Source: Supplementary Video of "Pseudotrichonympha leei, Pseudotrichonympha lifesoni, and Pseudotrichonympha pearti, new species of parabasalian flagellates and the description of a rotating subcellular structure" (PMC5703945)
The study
The authors describe Pseudotrichonympha, large single-celled parabasalian flagellates from the hindguts of termites, using light microscopy and SSU rRNA sequences from isolated cells. The hosts are Prorhinotermes simplex and Coptotermes gestroi (Florida) and Coptotermes cf. acinaciformis (Australia).

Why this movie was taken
It accompanies the morphological description, in particular of a spherical body inside the cytoplasm of P. pearti, the species from P. simplex. Hindgut contents were suspended in Trager's medium U. Symbionts of P. simplex and C. gestroi were filmed by differential interference contrast with a colour video camera; cells were also isolated by glass micropipette on an inverted microscope. The caption is only "Supplementary Video". The first and last frames look very different, so it probably joins several clips; which species each shows is unsure. No fluorescent marker is stated for this movie; background colour is probably from lighting and camera. Single panel; no clock or scale bar is seen in the two frames available, and frame interval is not stated.

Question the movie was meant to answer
What do the living cells look like, and what, if anything, does the spherical body inside the cytoplasm do over time?

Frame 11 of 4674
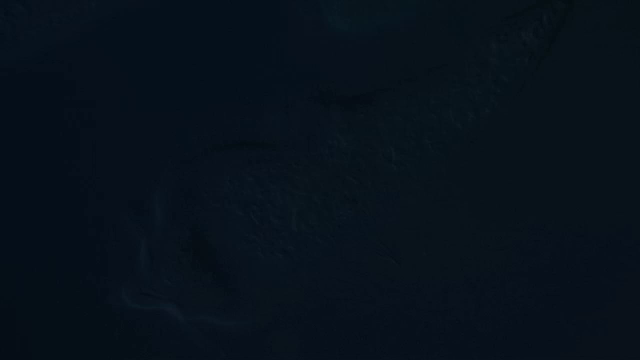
Pseudotrichonympha is a giant parabasalian flagellate that lives in the anaerobic hindgut of wood-feeding termites. Cells of this genus carry thousands of flagella in long rows along the body, with a specialised rostrum and cap at the front, behind which lies the single nucleus. They phagocytose wood particles and ferment the cellulose, and their hydrogen and acetate feed gut microbes and the host. In Pseudotrichonympha from other hosts, the cytoplasm also houses Bacteroidales endosymbionts that fix and recycle nitrogen, a scarce element in wood. The movie asks how living cells look and move, and whether the spherical body reported in P. pearti is an inert inclusion or something that changes, such as a vacuole that fills and empties.

Here a large, elongated cell, probably Pseudotrichonympha, lies across the field, narrowing toward one end. Its coarsely granular interior fits cytoplasm packed with ingested wood, symbionts or other inclusions, which DIC cannot tell apart. At the broader end, wavy lines beyond the granules could be flagella or a folded cell surface, so I cannot yet say which end is the front. The picture is nearly black, probably a fade-in, so the absence of a visible nucleus or spherical body means little, and one frame cannot show whether the flagella are beating.

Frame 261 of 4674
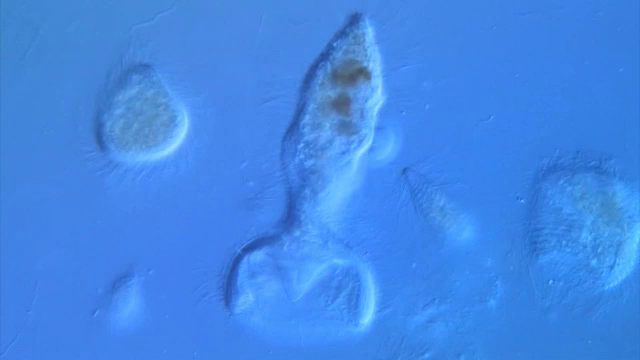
A title now names the first cell *Pseudotrichonympha leei* from *Coptotermes gestroi*, and the following clips show different cells, so their shape differences are not one cell changing. Once the fade-in ends, the first cell's broad end proves to be clear of coarse granules and drawn out to a small pointed tip with wavy shoulders. This is probably the rostrum with its cap, so the wavy lines noted earlier belong to the front, and the granule-packed taper is the rear. The second cell is harder to orient: its tapered tip carries a bright, refractile knob, while its broad clear end bears dark, claw-like projections that could be bundled long flagella at a collapsed front or torn surface. Rows of flagella give its flanks a scalloped, fringed edge.

The last cell narrows to a waist above a swollen, lobed, clear end. This could be normal flexibility or damage from osmotic or oxygen stress in the medium. The brown inclusions packed in its tapered part are probably ingested wood. Its smaller flagellated neighbours are probably other gut symbionts, such as *Holomastigotoides*. The first two cells barely move within their clips, and I cannot identify a spherical body yet.

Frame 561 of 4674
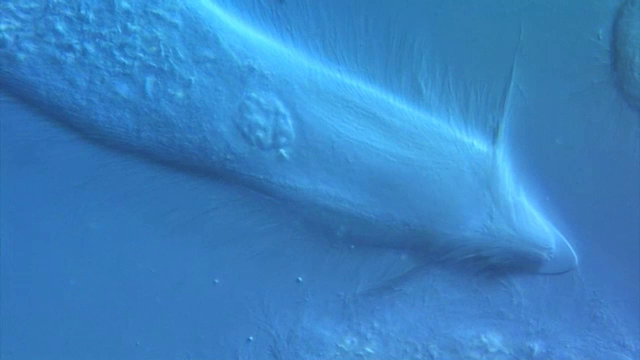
The front of a new cell, seen at higher magnification, shows how *Pseudotrichonympha* divides its labour. A clear cap covers the rostrum, long flagella fan out just behind it, and shorter flagella clothe the flanks. Fine lengthwise lines under the surface fit the flagellar bands and their associated fibres. The lumpy round body at the border between smooth anterior and granular cytoplasm is almost certainly the nucleus. Its thick cords are probably chromatin, which stays condensed between divisions in many parabasalians, so they need not mean mitosis. Coarse inclusions are kept behind it.

Before this cut, the waisted cell held its shape while some nearby flagella shifted, which favours lasting deformation or damage over active flexing. Another cell carried a ringed body in its clear, rounded end. This could be the spherical body or a nucleus in a swollen front, and it did not clearly change. That cell and its neighbours shifted together, so the stage or fluid moved them, not swimming.

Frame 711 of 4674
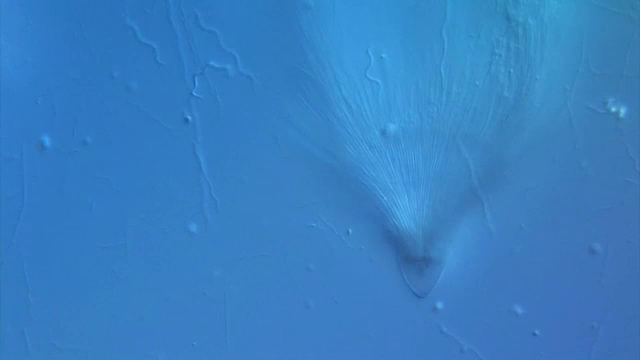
The first cell keeps its overall form while the focal plane moves through it, so the view samples different depths of one architecture. The nucleus stays in place and its thick cords appear in changing arrangements, as expected of condensed chromatin threading its whole volume; nothing shows chromosomes separating. A small refractile granule stays beside it. As focus reaches the surface, closely spaced lengthwise lines emerge over the granular cytoplasm, supporting the flagellar-band reading. The stiff-looking flagellar tuft behind the rostrum holds nearly the same position, so I see no clear propulsive stroke.

After a cut, another front, possibly of a different cell, shows fine lines converging just behind the clear cap. These are probably flagellar rows or the long flagella themselves, gathered at the rostrum, where the cytoskeleton is organised in related parabasalians. The smooth cap itself shows no flagella. Wavy threads nearby could be spirochaetes or shed flagella. No spherical body is identifiable here.

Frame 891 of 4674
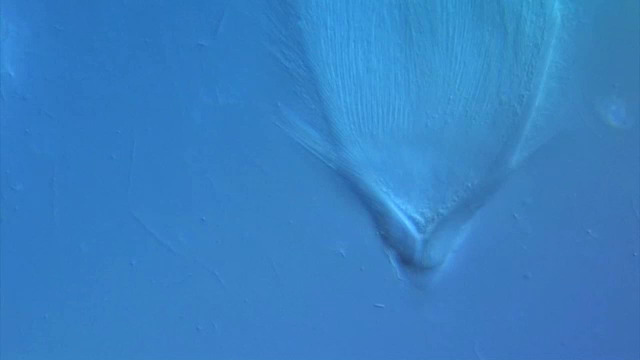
The cell holds still while focus passes into its front, returns to the surface and goes deeper again, revealing how the rostrum is layered. Outermost lies the fan of fine lines converging behind the cap, either long flagella or their anchoring rows. Beneath it, small granules line the rostral wall around smooth cytoplasm. They could be Golgi (parabasal) bodies, hydrogenosomes or bacterial symbionts, and DIC cannot separate these. Deepest, the wall appears as a thick V meeting a short central stem under the cap. This is probably the rostral tube, the cytoskeletal structure that organises flagellar rows in related parabasalians.

Farther back, the lengthwise rows stay visible at the deeper focus, perhaps because flagellar bands reach some way into the cortex. The fan returns in essentially the same arrangement, giving no sign of beating. The wavy threads outside also reappear in place, which favours shed flagella or immobile filaments over swimming spirochaetes. No spherical body is visible.

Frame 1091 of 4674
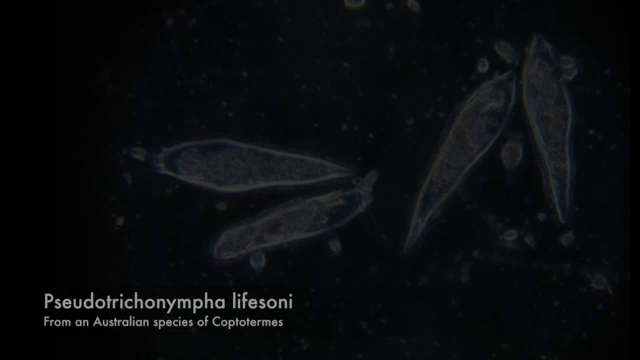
The rostrum of *P. leei* (perhaps the same cell at higher magnification) is built as a hollow axis beneath a clear hood, and a focal sweep steps down through it. At the surface, fine rows converge like spokes on the base of the hood, which fits flagellar rows gathering there. Deeper, a column with two parallel walls ends at a small plate under the hood, strengthening the rostral-tube reading. In related parabasalians this tube anchors the converging flagellar rows and may stiffen the tip. Fine oblique lines flank it, and granular cytoplasm stops in a V at its base. The granules fill that V, so they are not just a lining of the rostral wall, as I suggested earlier. The hood keeps its place, and nothing shows it flexing.

The title now introduces *P. lifesoni* from an Australian *Coptotermes*. Four large spindle-shaped cells lie among much smaller ones, probably other gut flagellates. The fading-in picture is too dim to judge nuclei, beating or a spherical body.

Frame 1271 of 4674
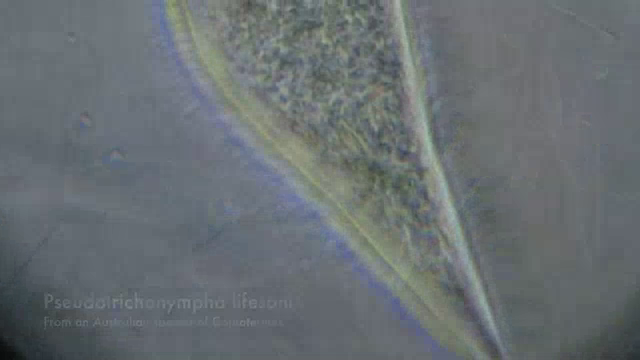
*P. lifesoni* keeps its granular interior apart from a clear outer layer, the same division of labour as in *P. leei*. In the four whole cells, granules fill the core but leave a clear zone at the blunt end of one cell. Two cells hold a dark, brownish patch that persists, more likely compacted wood than a nucleus, though neither can be excluded. The small ringed body in one cell also stays put, with no visible filling or emptying. Cells and their small neighbours keep their relative positions as the view slowly enlarges, so none is swimming or contracting.

After the cut, a tapering end at higher magnification shows a broad, granule-poor cortex, probably the zone holding flagellar bands and their fibres. A faint fringe of fine hairs along both flanks fits flagella. Inside, densely packed short particles, some lying lengthwise, could be bacterial endosymbionts, hydrogenosomes or wood fragments. Neither cap nor nucleus is in view, so this could be front or rear.

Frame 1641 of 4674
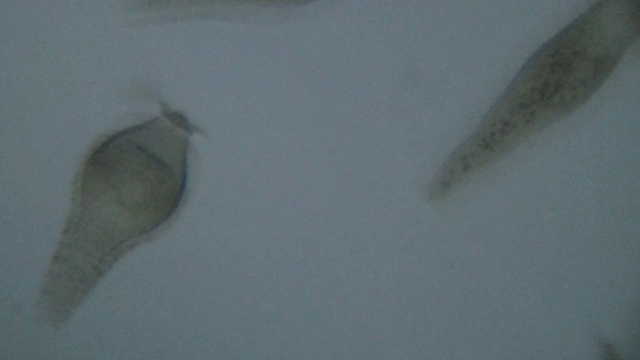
*P. lifesoni* keeps finer contents in front and coarse wood behind. The view travels without a break from the tapered end to a small peak on narrow shoulders, probably the rostrum, so the tapering end seen earlier is the rear. Finer-grained cytoplasm lies just behind the peak, followed by a pale, lumpy body among the short particles, which is probably the nucleus. The picture then dissolves to a second front, either another cell or the same one filmed again. It has a similar pale patch, and as the view moves back from it, angular splinters and dark wedges appear, most likely ingested wood; the short particles among them could still be symbionts. Fringing flagella run along both flanks, which fits drive from the whole surface, but no stroke can be followed.

After another dissolve, untitled cells at lower magnification show a clear front with a small cap, a swollen middle and a long tapering rear. One holds a dark, rounded mass in its middle, probably packed wood. Another has a dark, flared cap with a faint tuft beside it, perhaps long flagella or adhering debris. A curved internal line and a faint rounded area could be nucleus, spherical body or cytoplasmic boundary. The cells shift together, so the stage moved and none is visibly swimming.

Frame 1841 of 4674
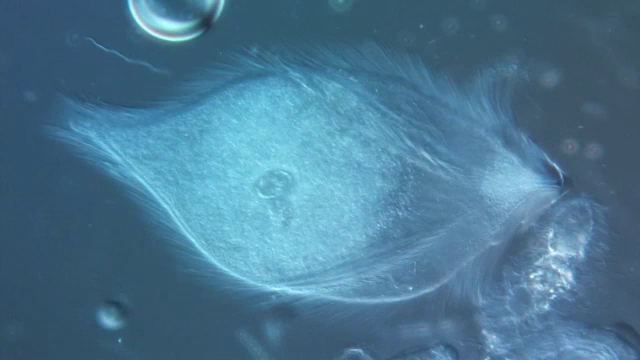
*P. pearti* now gives the first good candidate for the spherical body, a small, smooth, round structure set in the granular mid-cell cytoplasm, and its interior is in motion. In the titled cell its rim holds its size and place, yet the texture inside keeps being replaced while the cytoplasm around it stays the same, and a similar pattern returns about every 48 frames. Contents that recur inside a steady outline suggest something turning, rather than filling, emptying or a focus change, although the body is too small here to follow the direction. A fainter rounded area nearer the rostrum could be the nucleus, which would make the mid-cell body a separate structure.

After a cut, another cell, presumably the same species, holds a lumpier body with an irregular shadow trailing from it. It could be the same kind of body, with contents or mid-change, or a nucleus; the cut rules out reading this as a transformation. Its even, fine granules, probably symbionts or organelles, stop at a clear front crossed by lines converging on the rostrum, which fits flagellar bands. Flagella fringe the flanks and the tapered rear, with longer ones near the rostrum. The titled cell neither swims nor changes shape.

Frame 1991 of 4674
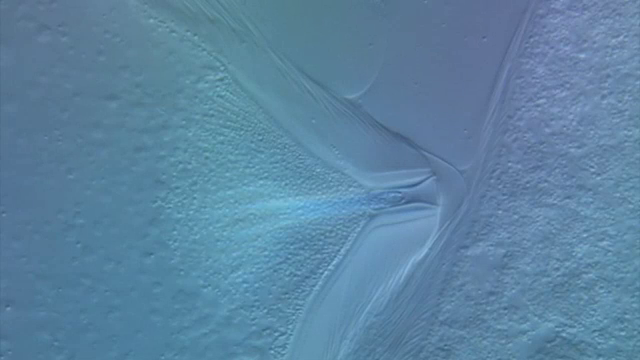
*P. pearti* keeps two bodies side by side in its mid-cell cytoplasm. What I called a trailing shadow is a second, rounded one that was out of focus. Both blur as focus reaches the flagellar lines near the rostrum. Deeper in, the second shows a smooth rim and a small inner spot while its neighbour stays lumpy. The lumpy body is probably the nucleus with condensed chromatin and the smooth one the spherical body, though the reverse is possible. Neither clearly moves, fills or empties. The flagellar fringe keeps its arrangement, so the cell is not visibly swimming.

After the cut, a rostrum, presumably of the same species, shows a narrow walled tube under the hood. A bundle splays from its base into the granules, and because DIC uses polarised light, its distinct contrast suggests ordered filaments. These could be axostylar or parabasal fibres tying the rostral tube to the cell interior. A broad granule-free cortex flanks it, and long flagella lie close-packed between this cell and its neighbour.

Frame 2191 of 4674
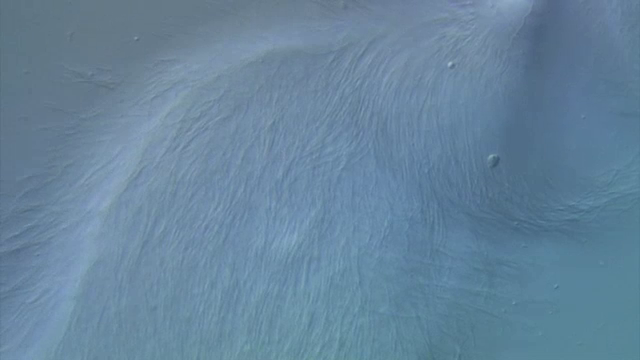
*P. pearti* (presumed) organises its flagellar coat around the rostrum. As focus climbs from the rostral tube to the surface, the tube and hood fade and a wide fan of fine rows sharpens, radiating from the tip and running back over the body. This fits flagellar rows, or the bands beneath them, converging at the front. The fan lies over the bundle I described earlier, so that bundle may partly be these rows seen out of focus rather than axostylar or parabasal fibres. The outline and the flagella packed against the neighbour hold their places, so focus, not movement, explains the change.

After the cut, a cell, perhaps of the same species, shows the coat itself: flagella lie densely over its surface, locally aligned in gentle waves, and fringe its flank. Neighbouring flagella lying in step could reflect coordinated beating, but one view cannot separate that from passive combing. No spherical body is visible at this surface focus.

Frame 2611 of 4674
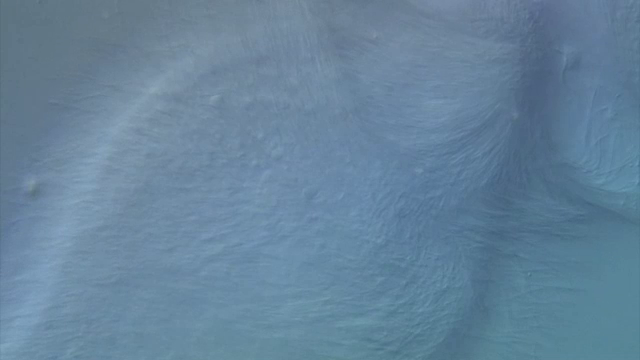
*P. pearti* (presumed) carries a nucleus and a separate spherical body at different depths, and a focal sweep from one face of the cell to the other passes through both. Beneath the upper flagellar coat come fine oblique rows, probably flagellar bands, then granular cytoplasm. The smooth-rimmed body, with a rounded inner core, sharpens first. The nucleus, an oval with lumpy chromatin inside a clear rim, sharpens deeper and nearer the rostrum. This strengthens the earlier assignment: lumpy is nucleus, smooth is spherical body.

The body's core does not hold still. While its rim is in focus, the lumps inside rearrange almost completely every few frames, whereas the nucleus and the cytoplasmic granules keep their pattern through the same sweep. Its contents are therefore probably moving, as in the titled cell. The body then shrinks to a small speck as the nucleus comes into focus, which leaving the focal plane explains best. A granule-free cortex separates the granules, perhaps symbionts, from the surface.

The far face is flagellated too, so the coat wraps the cell. Its flagella lie more crosswise than those above, perhaps from a different beat phase or from pressing against the glass. The cell is not visibly swimming.

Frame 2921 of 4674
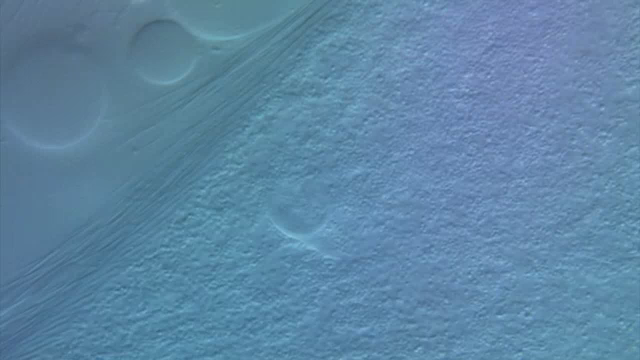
*P. pearti* (presumed, after another cut) shows the spherical body as a solid form cut at successive depths. Focus first meets a round body with a clear rim around a lumpy core. As it passes on, the ring narrows to an arc, then to a crescent with a crease trailing from its edge, and finally to a slanting slit where it rests. Late in the interval the crescent returns, as focus moves part of the way back. Smooth spheres outside the cell, possibly vesicles or droplets, sharpen and blur one after another in step with this, so refocusing explains the sequence and nothing shows the body losing or regaining volume. The slit is probably the body's edge meeting a tail or sheath that extends from one side.

Because the ring passes into the slit without a break, all these views probably belong to the spherical body, and the nucleus is not in view. While the ring is in focus, its core is rearranged from frame to frame much more than the cytoplasm around it, so the contents are probably moving again. My preference for focus, when the body shrank to a speck, is strengthened. The flagella along the flank hold their arrangement.

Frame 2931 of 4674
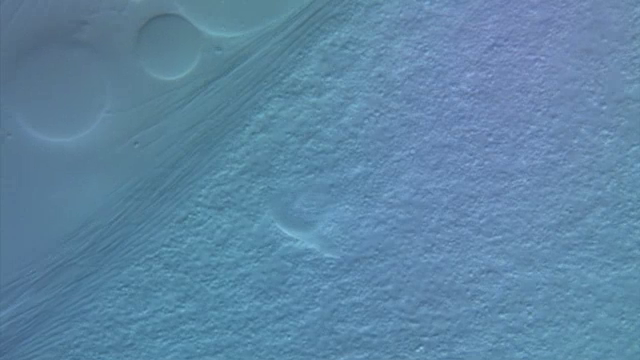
The spherical body of *P. pearti* (presumed) does not fill or empty over this short interval. It stays in the same place in the cytoplasm, but its smooth interior now looks more like a hooked crescent with granular or lumpy material on its concave side, and the crease trailing from its edge is distinct. This is what a slightly different slice through a rounded body with a clear sheath, a lumpy core and a tail-like extension would show.

Focus does seem to be moving: the rim of the smaller sphere outside the cell sharpens at the same time, and the crescent matches the one seen just before the slit, when focus was passing the other way. So the slit and the return of the crescent read as one compartment sampled twice, not as collapse and refilling. I cannot tell whether the material on the concave side is the core or cytoplasm pressing on a soft sheath.

The flagella stay closely aligned along the flank, and the cell is not visibly swimming.

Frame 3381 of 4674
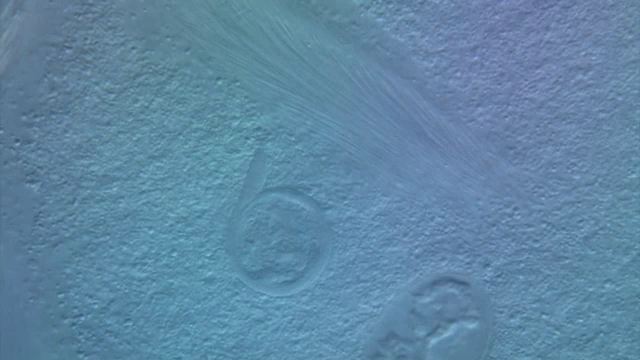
The spherical body of *P. pearti* (presumed, in a new clip after a cut) rotates inside the cell. It is a layered compartment: a smooth, clear sheath wraps a round, lumpy core, and a tapering, tail-like extension reaches from the sheath into the cytoplasm. The sheath and tail keep their place while lumps and gaps in the core circle counterclockwise in this view, and the same core pattern returns about every 100 frames. The separate oval nearby, with thick chromatin cords, is most likely the nucleus; its cords and the surrounding granules stay put, so neither drift nor focus can account for the turning. Something must be driving the core against its surroundings, perhaps cytoskeletal motors acting at the sheath or along the tail, but nothing here shows the motor. The core could be a specialised organelle, engulfed material or a symbiont.

Focus also shifts a little: the clear crescent looks wider and the tail fades, then both return, with nucleus and flagella changing alongside. The outer diameter does not swell or shrink, so a filling and emptying vacuole is not supported. My earlier crescent, slit and crease fit partial slices through this sheath and tail. Flagella still lie tightly bundled, probably between this cell and a neighbour, without visible swimming.

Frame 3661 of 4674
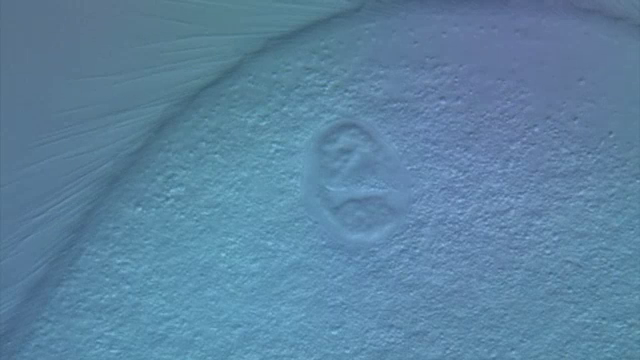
The core of the spherical body in *P. pearti* (presumed, in a different cell after a cut) turns steadily counterclockwise in this view, about 9 degrees every 8 frames and roughly 130 degrees over the clip. Its pale rim holds its size and place, and the larger oval nucleus and the granules beside it do not turn at all, so this is rotation of the core within the cytoplasm rather than drift, refocusing or a fill-and-empty cycle. The core turns as one piece, with its lumps keeping their arrangement, which suits a structured body driven round better than stirred fluid. It is about three times slower per frame than in the last cell, perhaps because speed varies between cells or the cell is flagging. Only a short spur marks the rim here, so a long tail may lie out of plane or be variable.

The nucleus holds thick chromatin cords mostly near its envelope, around a smooth area that could be nucleoplasm or a nucleolus.

Further cuts show other views centred on a nucleus, with no separate spherical body identifiable. In the last, a line crosses the nucleus, perhaps a chromatin cord, an envelope fold or an overlapping body; nothing shows division. Its flagella splay from the flank, without a traceable stroke.

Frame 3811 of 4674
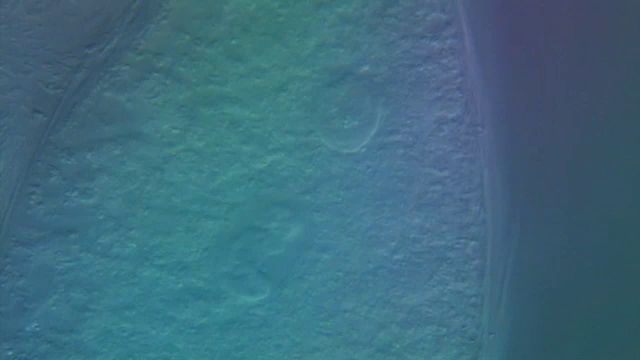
The nucleus of *P. pearti* (presumed) keeps its structure while a focal sweep samples different depths. Near one face, the chromatin cords fade but a small lens-shaped compartment bounded by the crossing line remains. Deeper, an oval rim surrounds a rounded, lumpy region and a crescent below it. The line is therefore more likely a boundary than a chromatin cord: perhaps a fold in the nuclear envelope, or the spherical body pressed against or overlapping the nucleus. The original arrangement returns midway, so focus, not division, explains the changes. Toward the surface, the nucleus gives way to faint lines, probably flagellar bands, with granules where it had been.

After the cut, another cell holds two separate structures: a round body with a thin, partly visible rim and a grainy centre, and a larger, irregular one, probably the nucleus. This fits the rim-and-core plan of the spherical body. Flagella lie along the flank, but this single view cannot show filling, emptying or beating.

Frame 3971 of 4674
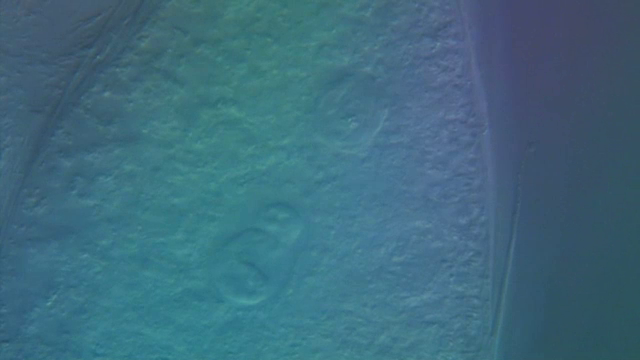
The nucleus of *P. pearti* (presumed) is probably the irregular, lobed structure. As focus shifts, it resolves into a large lobe with a curved, lumpy region, joined to a smaller lobe that holds its own bright spot. A faint common outline wraps both, which fits one bent or constricted nucleus, though a vacuole with a side chamber is not excluded by this view. No division or fusion is seen.

The other structure is still a round body with a thin rim and grainy core, the plan of the spherical body, although its rim softens as focus changes. Its core does not visibly turn here, unlike in the cells before. The cell may be damaged, treated or simply inactive, or the view may miss the moving part.

The change in the lobed structure comes early, and both structures then only sharpen and soften slightly. Granules near the flank and the flagellar bundle outside change clarity too, so refocusing explains this. The round body neither fills nor empties, and the cell holds its place without visible swimming.

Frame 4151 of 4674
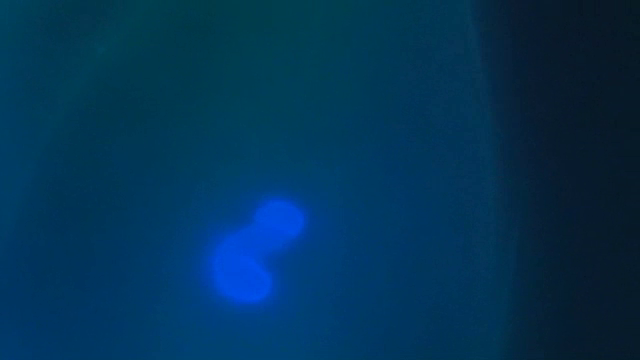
*P. pearti* (presumed, same cell) now shows that its two bodies differ in content. After a fade, the view switches to fluorescence: the lobed structure glows intensely, while the round body nearby gives no distinct signal. The dye is not named. If it is a DNA stain such as DAPI or Hoechst, as the strong contrast suggests, the lobed body is the nucleus and the thin-rimmed round one is the spherical body, poor in DNA. That argues against the spherical body being a second nucleus or a mass of DNA-rich symbionts. Autofluorescence remains possible.

The signal fills the small lobe, then runs through a bridge into a curved mass around a dim notch. This fits one continuous, bent or constricted nucleus better than two separate vacuoles. It could be deformed or pressed against something clear; the constriction alone does not show division, and its shape holds throughout.

No bright specks mark the cytoplasmic granules, but weak exposure or blur could hide bacterial DNA. The glare also conceals any chromatin cords.

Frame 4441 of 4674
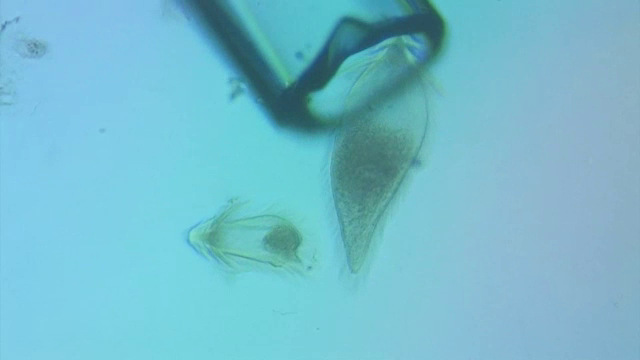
*P. pearti* keeps its body plan as a pipette reaches it, giving a whole-cell view of the species. A small cap tips the rostrum, long flagella sweep back from behind it like a barb, the cytoplasm behind stays clear, and densely packed granules fill the middle and thin into the tapering, finely fringed rear. The spherical body and nucleus cannot be resolved at this magnification.

The cell hardly moves on its own. As the pipette mouth comes over its front, it is displaced rearward without visibly deforming, probably by contact or fluid flow; it has not yet been taken up. Isolating one cell ties its SSU rRNA sequence to this morphology.

The smaller neighbour has a similar barbed rostrum, but its dark contents are a clump in a ragged rear, so it is probably a damaged *Pseudotrichonympha* that has lost cytoplasm, or else another species. It also shifts, and its clump changes from two-lobed to more compact, perhaps because the cell rolls.

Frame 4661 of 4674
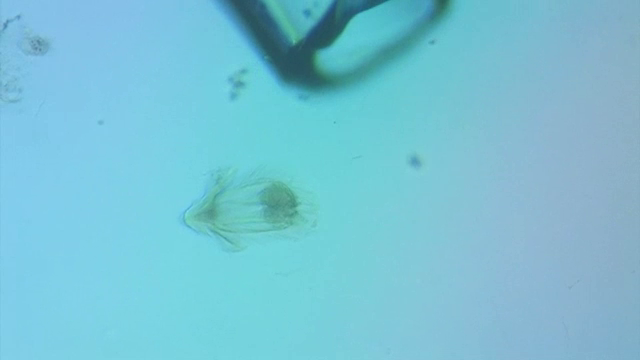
*P. pearti* is now isolated from its neighbours by fluid flow rather than by its own swimming. The cell first shifts toward the pipette, then its front passes through the mouth and the tapered rear follows. It is soon a blurred, dark body inside the bore, leaving the focal plane as it goes, and it is out of view by the time the pipette withdraws. The rear keeps its taper during entry and no granules spill, so the cell apparently goes in whole, though blur could hide small tears. Its SSU rRNA can then be amplified from one identified cell.

The smaller neighbour is left behind, nudged slightly, probably by the same flow. Lengthwise lines, probably flagellar rows or cortical fibres, now stand out between its barbed rostrum and the clump, which looks notched again, while threads trail from the open-looking rear. This fits rolling of a damaged cell, not division. Its barb flares wider, perhaps from flagellar movement or the roll. Neither cell shows a resolvable spherical body, so this clip adds nothing on what drives its rotation.

